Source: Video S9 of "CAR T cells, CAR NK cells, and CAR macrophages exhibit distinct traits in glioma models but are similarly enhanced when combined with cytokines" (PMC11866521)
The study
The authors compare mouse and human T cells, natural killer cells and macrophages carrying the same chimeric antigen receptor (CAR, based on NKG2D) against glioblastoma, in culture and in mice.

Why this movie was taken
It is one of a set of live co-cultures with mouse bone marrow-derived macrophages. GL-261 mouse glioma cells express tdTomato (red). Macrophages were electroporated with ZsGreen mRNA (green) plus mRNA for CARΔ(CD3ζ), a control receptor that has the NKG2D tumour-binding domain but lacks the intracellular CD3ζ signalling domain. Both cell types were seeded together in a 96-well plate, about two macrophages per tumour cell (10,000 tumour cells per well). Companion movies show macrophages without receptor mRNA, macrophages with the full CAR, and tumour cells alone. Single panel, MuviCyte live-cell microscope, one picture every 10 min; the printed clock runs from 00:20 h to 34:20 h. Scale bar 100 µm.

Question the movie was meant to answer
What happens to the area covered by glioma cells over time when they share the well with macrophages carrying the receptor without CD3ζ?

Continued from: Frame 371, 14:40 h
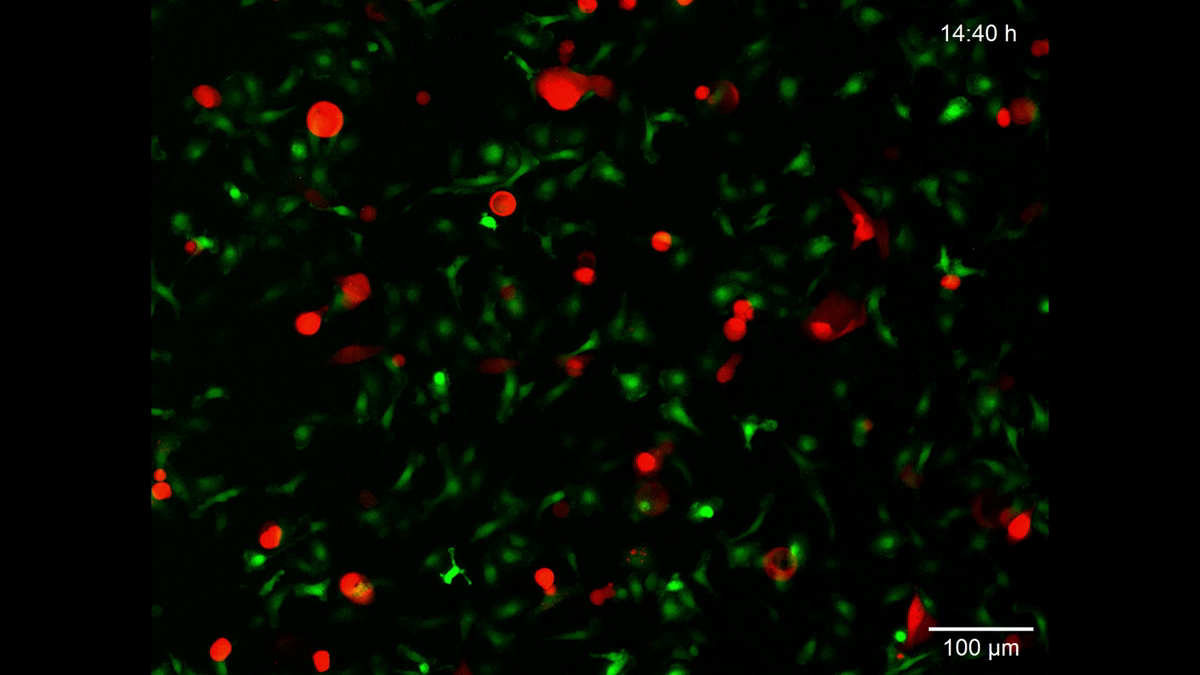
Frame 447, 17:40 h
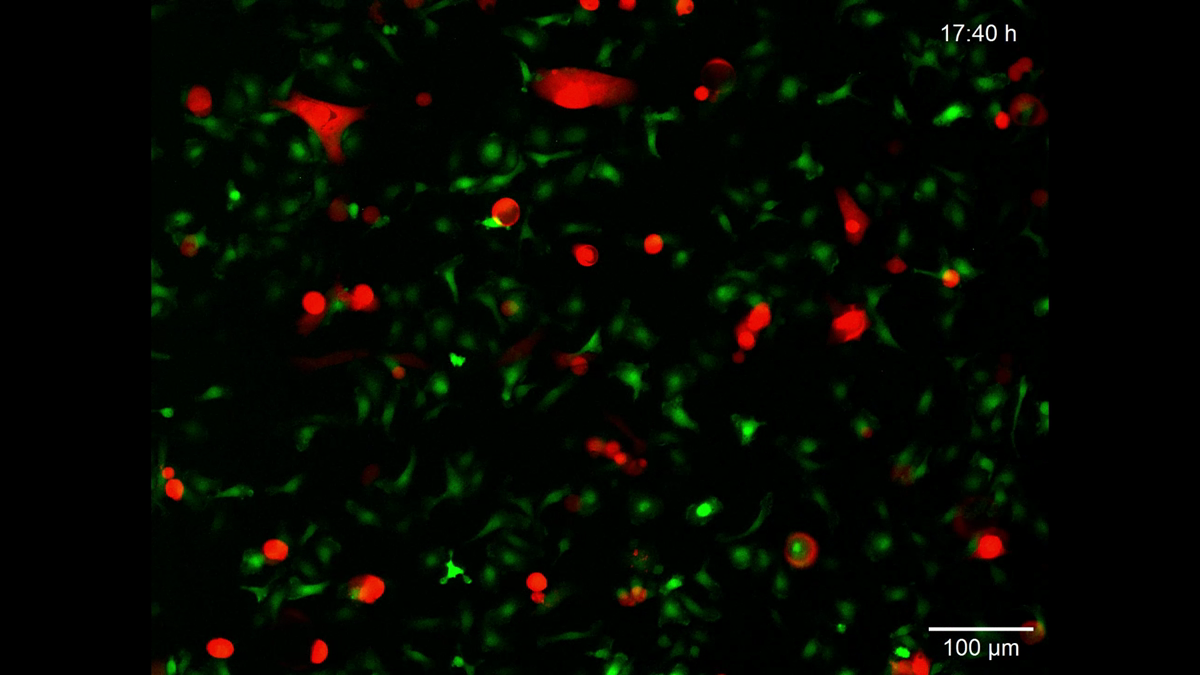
Two large glioma cells now gain ground, but others retract or break up, so tumour coverage rises only modestly. The big upper-left cell, round for over 14 hours, becomes a teardrop by 15:10 h, anchors at several corners by 15:40 h, and ends as a flat triangle. Its dark cavity widens during spreading and has largely filled by 17:40 h, which argues against lethal damage; the macrophage earlier attached there did not prevent integrin- and actin-driven spreading. The top cell widens again into a spindle without daughters, so its earlier rounding was probably reversible contraction, not mitosis.

At right, the broad flat cell pulls in to a compact body, while two elongated lower-right cells shorten after 17:00 h.

Lower centre, two glioma bodies merge, turn irregular by 16:40 h, then become a chain of small bodies: probably fragmentation, though blebbing remains possible. Just below, smaller pieces now overlap ZsGreen, a candidate for uptake of debris. The upper-centre macrophage stretches onto its still-intact partner.

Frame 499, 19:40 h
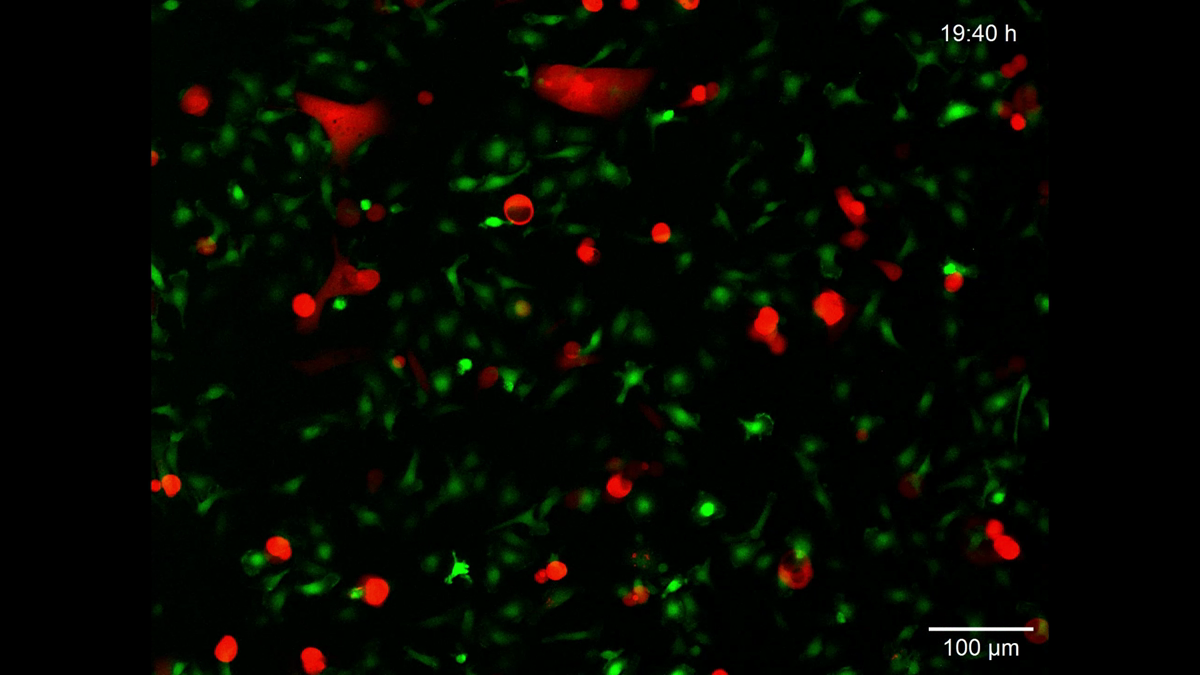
The glioma cells gain ground again, with spreading outpacing retraction so that total coverage rises by about a tenth. Left of centre, a glioma cell between two round neighbours elongates from 18:20 h and becomes a branched, flat cell with a long upward process, despite a nearby macrophage. The two big top cells stay broad and flat, probably through lamellar adhesion.

Cavitated glioma cells change quickly but need not die. The thin-rimmed cell right of the top cell is still a large ring at 18:40 h and a compact, bright sphere at 18:50 h. Its tdTomato is conserved, so the cavity probably collapsed or was expelled through the surface, without rupture of the cell. The right-edge ring becomes a lobed cluster, and the lower-right one turns irregular against a macrophage after 19:10 h; intrinsic stress could explain both without macrophage killing. The upper-centre cell keeps its wide cavity and intact rim.

The lower-centre chain regathers into a round body with dim remnants, so my fragmentation reading there was probably wrong, at least in part. Near the centre, tdTomato now coincides with a ZsGreen macrophage, a candidate for uptake.

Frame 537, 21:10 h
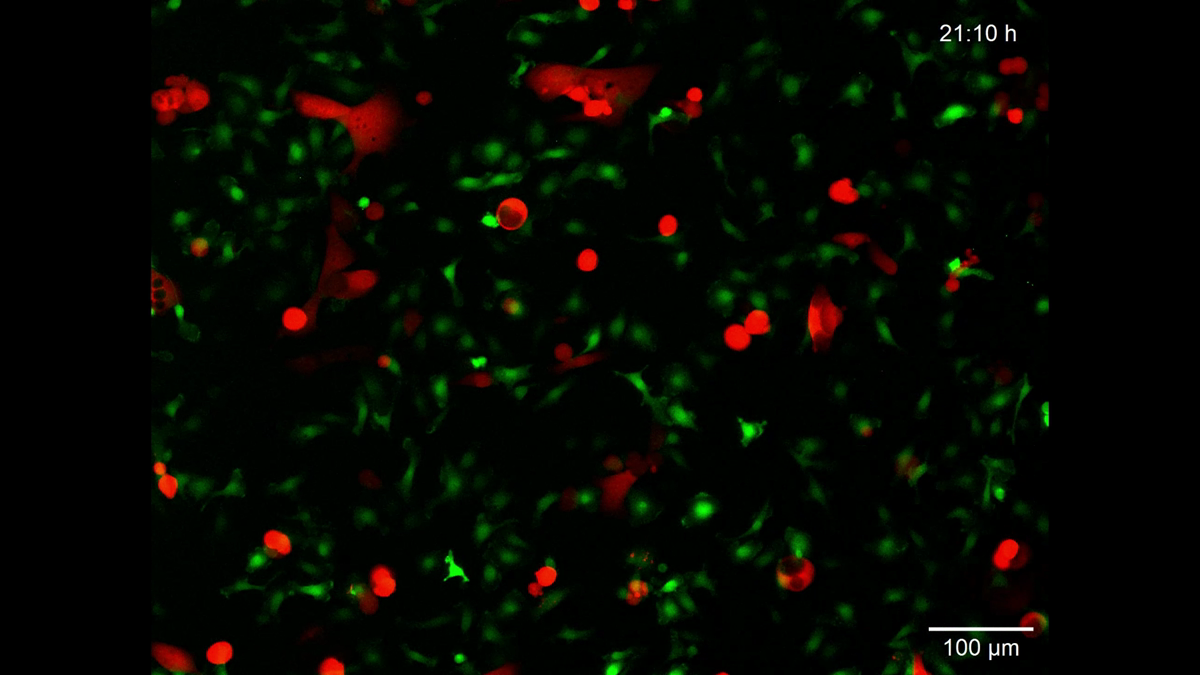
The glioma cells are now adding area more consistently, as several long-rounded ones attach and spread. Right of centre, a compact cell stretches into a spindle by 20:20 h, then flattens sideways. The lower-centre round body flattens into a triangle, which further weakens my earlier fragmentation reading there. At upper left, the big cell extends an arm and the branched cell below it broadens. Lobed glioma cells appearing at the left edge have probably moved into view, so their added area need not mean growth.

On the broad top cell, a bright sphere forms by 20:20 h, persists to 20:40 h, then splits at 20:50 h into two main masses that bleb vigorously. Mitotic rounding followed by blebbing during division would fit best, though apoptosis could look similar and two clear daughters are not yet visible.

Near the right side, the round glioma cell long held against a macrophage separates into two bodies at 20:50 h: one stays smooth, while the other crosses onto the macrophage and blebs into a chain of small pieces by 21:10 h. Total tdTomato is unchanged, unlike the cell lost left of centre around 04:40 h, so division with blebbing is at least as likely as death at the contact. The upper-centre pair remains intact.

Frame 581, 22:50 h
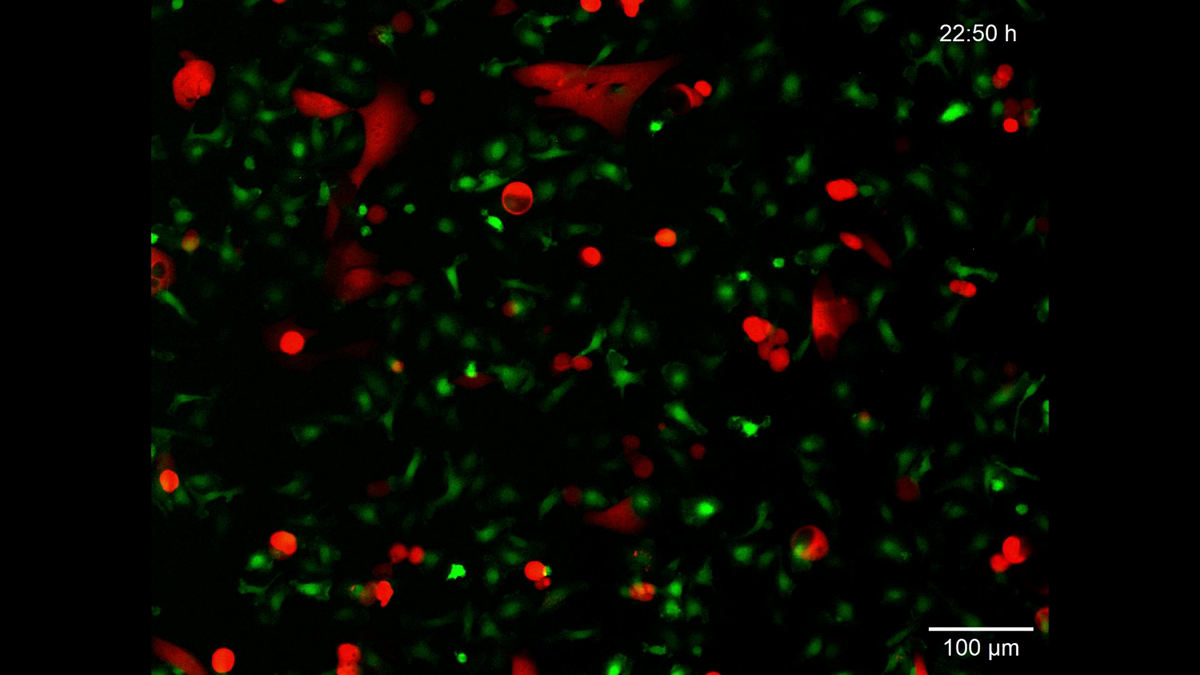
The glioma cells are recovering from states that looked like collapse, and their flat area grows by about a tenth. On the broad top cell, the bright lobes sink back into the sheet by about 22:00 h and it widens into a gapped triangle. That argues against apoptosis; it fits reversible blebbing or division with overlapping daughters spreading. At right, the pieces beside the macrophage smooth by about 21:40 h into two similar round bodies with their combined tdTomato unchanged, which favours division or reversible blebbing over death at the contact.

At lower left, a large glioma cell beside a macrophage already carrying tdTomato specks opens into a chain of bodies by 22:00 h, with no clear further uptake. Right of the top sheet, the cell that collapsed its cavity reopens it by 22:30 h, so such cavities can reform in a living cell. At upper left, the big cell extends its arm down to the branched cell, whose own body narrows and releases the bright round neighbour. Right of centre, a pair becomes a cluster of smaller bodies, either blebbing, division or fragmentation.

The upper-centre macrophage now separates from its still-intact partner, showing that prolonged contact need not kill. Several other macrophages shrink into small, bright ZsGreen bodies, through contraction or perhaps early death. Left of centre, one small tdTomato body increasingly coincides with ZsGreen, a candidate for uptake.

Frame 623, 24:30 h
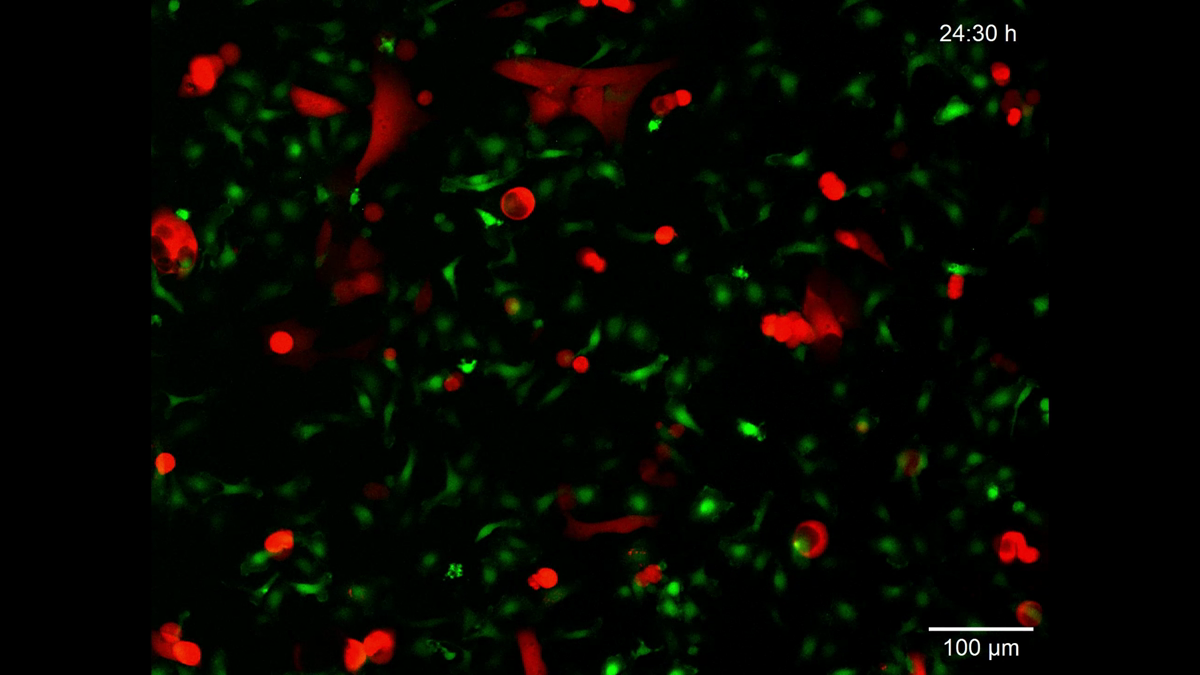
The glioma cells stay dynamic, and gains in attachment outweigh losses, so coverage still rises by about 6%. The lower-centre triangular cell stretches into a spindle and sends a thin process toward a dim neighbour. Right of centre, the cluster of smaller bodies compacts against the broad flat cell by 23:40 h and stays intact, so clumping is more likely than fragmentation. The chain of bodies at lower left also gathers into one elongated body by 23:40 h and moves down to join a neighbour at the bottom edge, again favouring reversible blebbing. At upper left, the big cell loses its broad links with its neighbours while the branched cell below retracts into rounder bodies. The widened top sheet now shows internal boundaries, which suggests several overlapping cells, though division was never seen directly. At the left edge, a large cavitated cell swells or moves into view.

Some macrophages now fare worse: a compact ZsGreen body at lower left breaks into specks from about 23:40 h, strengthening the case for early death there. At lower right, ZsGreen shifts around the cavity of a crescent-shaped glioma cell, which survives; a macrophage sitting in an indentation is likelier than tumour uptake.

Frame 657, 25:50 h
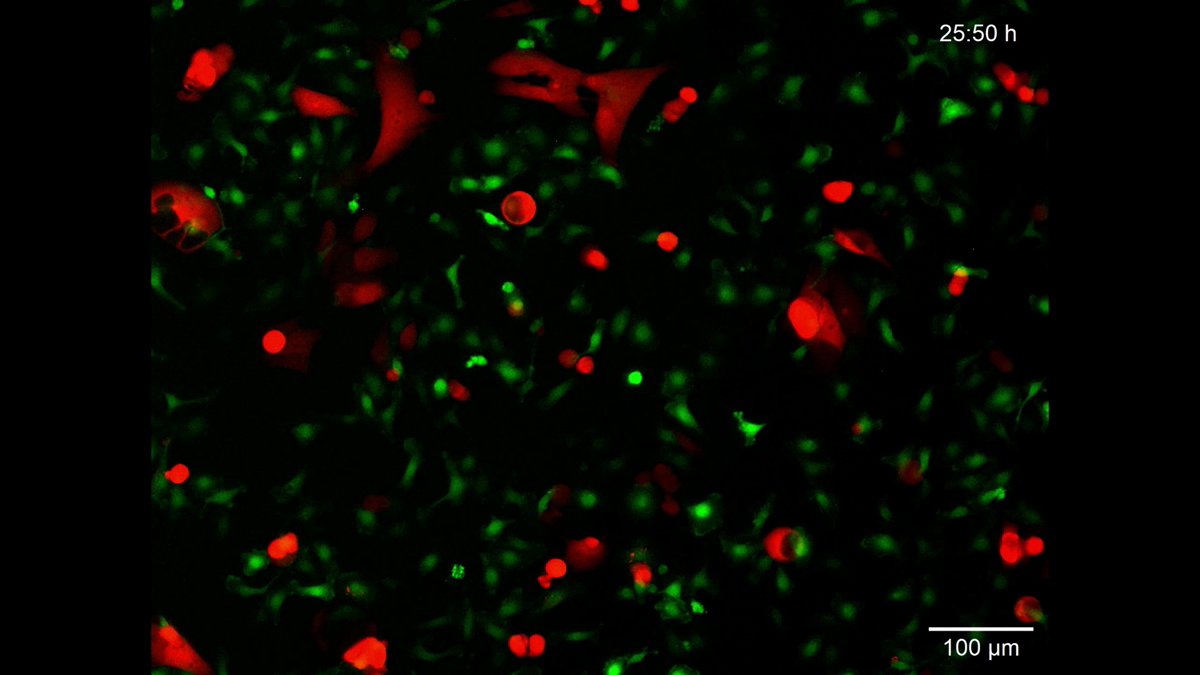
The glioma cells may be trying to divide among these macrophages: at the bottom edge, an elongated cell rounds up between 24:50 and 25:10 h, stays spherical to 25:40 h, and is two equal bodies with a thin gap between them at 25:50 h. Rounding followed by symmetric splitting makes this the clearest candidate division so far, probably mitotic rounding then cleavage, although chromosomes are not labelled and lasting separation is not yet shown.

Spreading and contraction balance here, so total coverage pauses. The lower-left corner cluster becomes a flat wedge, and the cavitated left-edge cell flattens as its cavities widen between thin strands. Right of centre, the lobed clump smooths into one oval body by 25:10 h, favouring reversible blebbing over aggregation of separate cells. Gaps open in the top sheet, leaving parts joined by a narrow bridge, which supports several cells there. The lower-centre spindle, however, retracts into a compact dome.

A branched macrophage near the centre rounds into a bright sphere after 25:30 h, through detachment, early death or possibly mitosis. No new tumour killing is clear.

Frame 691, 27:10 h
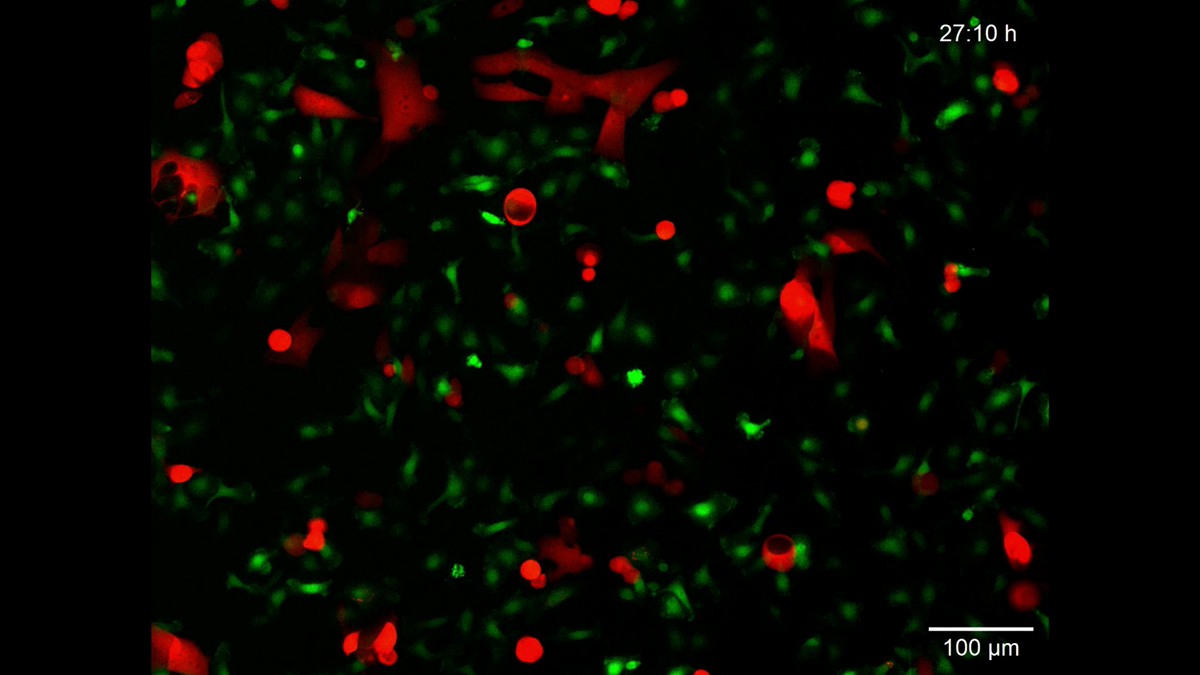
The glioma cells again show how reversible their shapes are, so my clearest division candidate now looks doubtful. The two equal bodies at the bottom edge separate a little further at 26:00 h, then turn relative to each other, draw into one oblong by about 26:40 h and end as a single large sphere. Cytokinesis that failed, with the daughters rejoining, fits the sequence, but so could blebbing or one cell lying over the other.

Elsewhere, spreading outpaces retraction and coverage rises by about a tenth. The lower-centre dome flattens into a ragged, lobed sheet and the top sheet's bridge widens, while the big upper-left cell retracts its lower tail.

The rounded macrophage near the centre stays spherical for an hour, then becomes knobbly without forming two daughters, which favours blebbing in early death. At lower right, ZsGreen leaves the glioma cell's cavity for its outer side and the tumour cell survives, again arguing against uptake. Right of centre, a small tdTomato body comes to coincide with a ZsGreen macrophage, but it has sat on and off the same macrophage for many hours without shrinking clearly, so surface attachment is likelier than engulfment.

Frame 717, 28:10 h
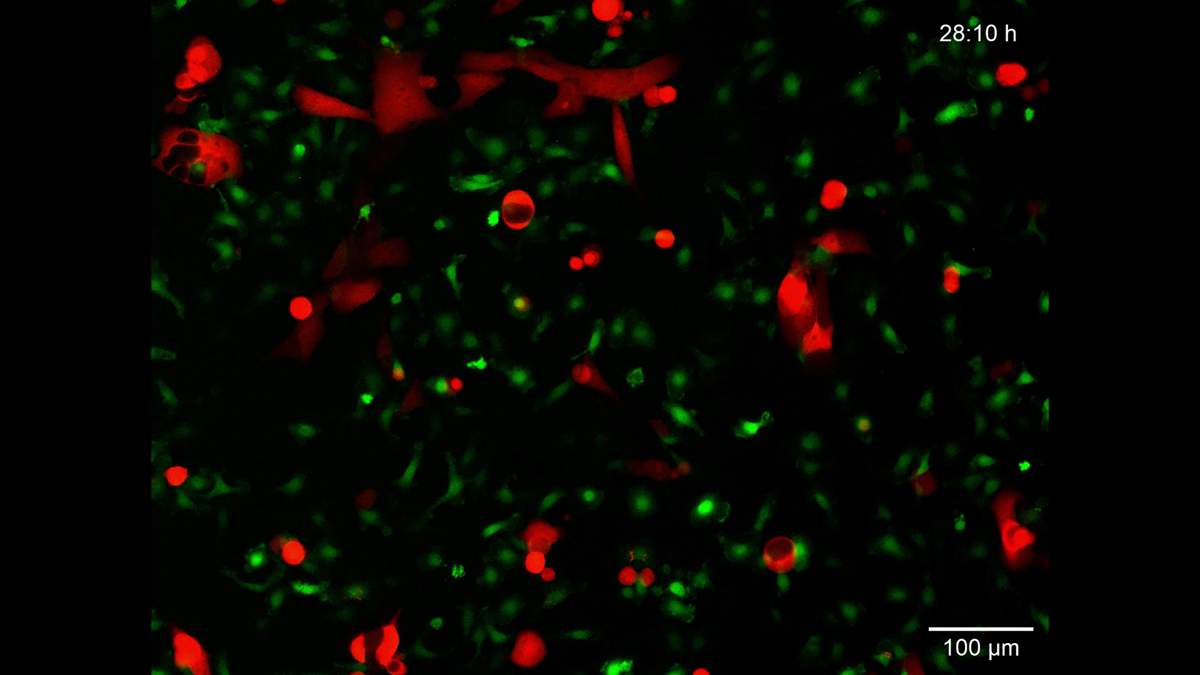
The glioma cells keep trading anchorage, so tumour coverage changes little. The downward arm of the top sheet thins to a spindle as its left end reaches toward the big upper-left cell, probably protruding on one side while adhesions release elsewhere. A ragged lower-centre cell contracts into a dome by about 27:50 h and the lower-left corner wedge pulls in, while dim rounded bodies right of centre flatten together. At upper left, a bright round cell moves upward as its flat partner lengthens, perhaps carried along on it.

The large sphere at the bottom edge stays single, giving no support for completed division there. The knobbly macrophage near the centre shrinks and dims, strengthening early death.

Small tdTomato bodies overlap ZsGreen more fully at two sites left of centre, though one overlap fluctuates, and the earlier candidate right of centre persists. This fits limited debris uptake through native receptors. The upper-centre glioma cell survives as a contracting macrophage touches it again.

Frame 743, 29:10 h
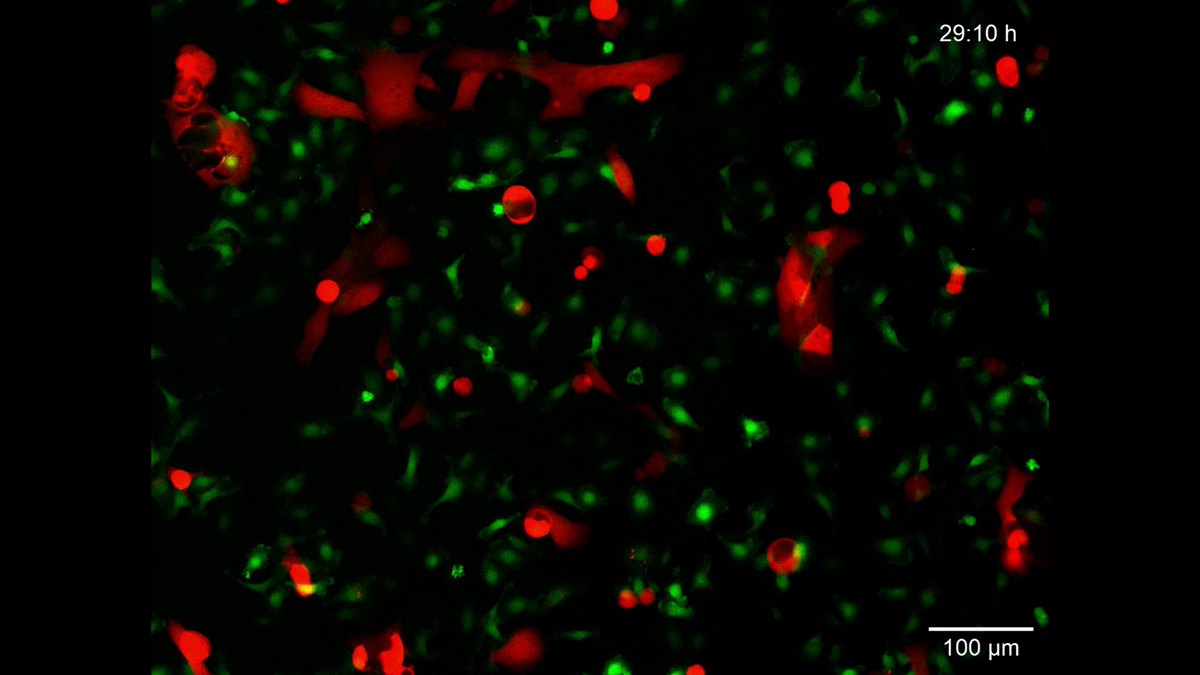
The macrophages' hold on small glioma bodies proves looser than it looked. At all three debris-uptake candidates, two left of centre and one right of it, tdTomato moves out from the ZsGreen overlap to sit beside it, so surface contact or stacking is likelier there than engulfment. They differ from the lower-centre macrophage, whose engulfed tdTomato stays inside it as fine specks. A nearby round glioma cell also draws slightly away from its macrophage intact.

The glioma cells still trade anchorage, with a small net gain of about 5% in coverage. The spindle below the top sheet shortens to a compact body by 28:20 h, a speed that suits sudden adhesion release and elastic recoil. The bottom sphere flattens and the lower-centre dome extends sideways. At right, an oblong body becomes two touching spheres by 29:00 h, possible division or unstacking.

At lower left, a glioma cell elongates and reorients as intense ZsGreen comes to overlap one end, probably a macrophage gripping or crossing it. ZsGreen also appears over the large cavitated cell at upper left, which remains spread and intact.

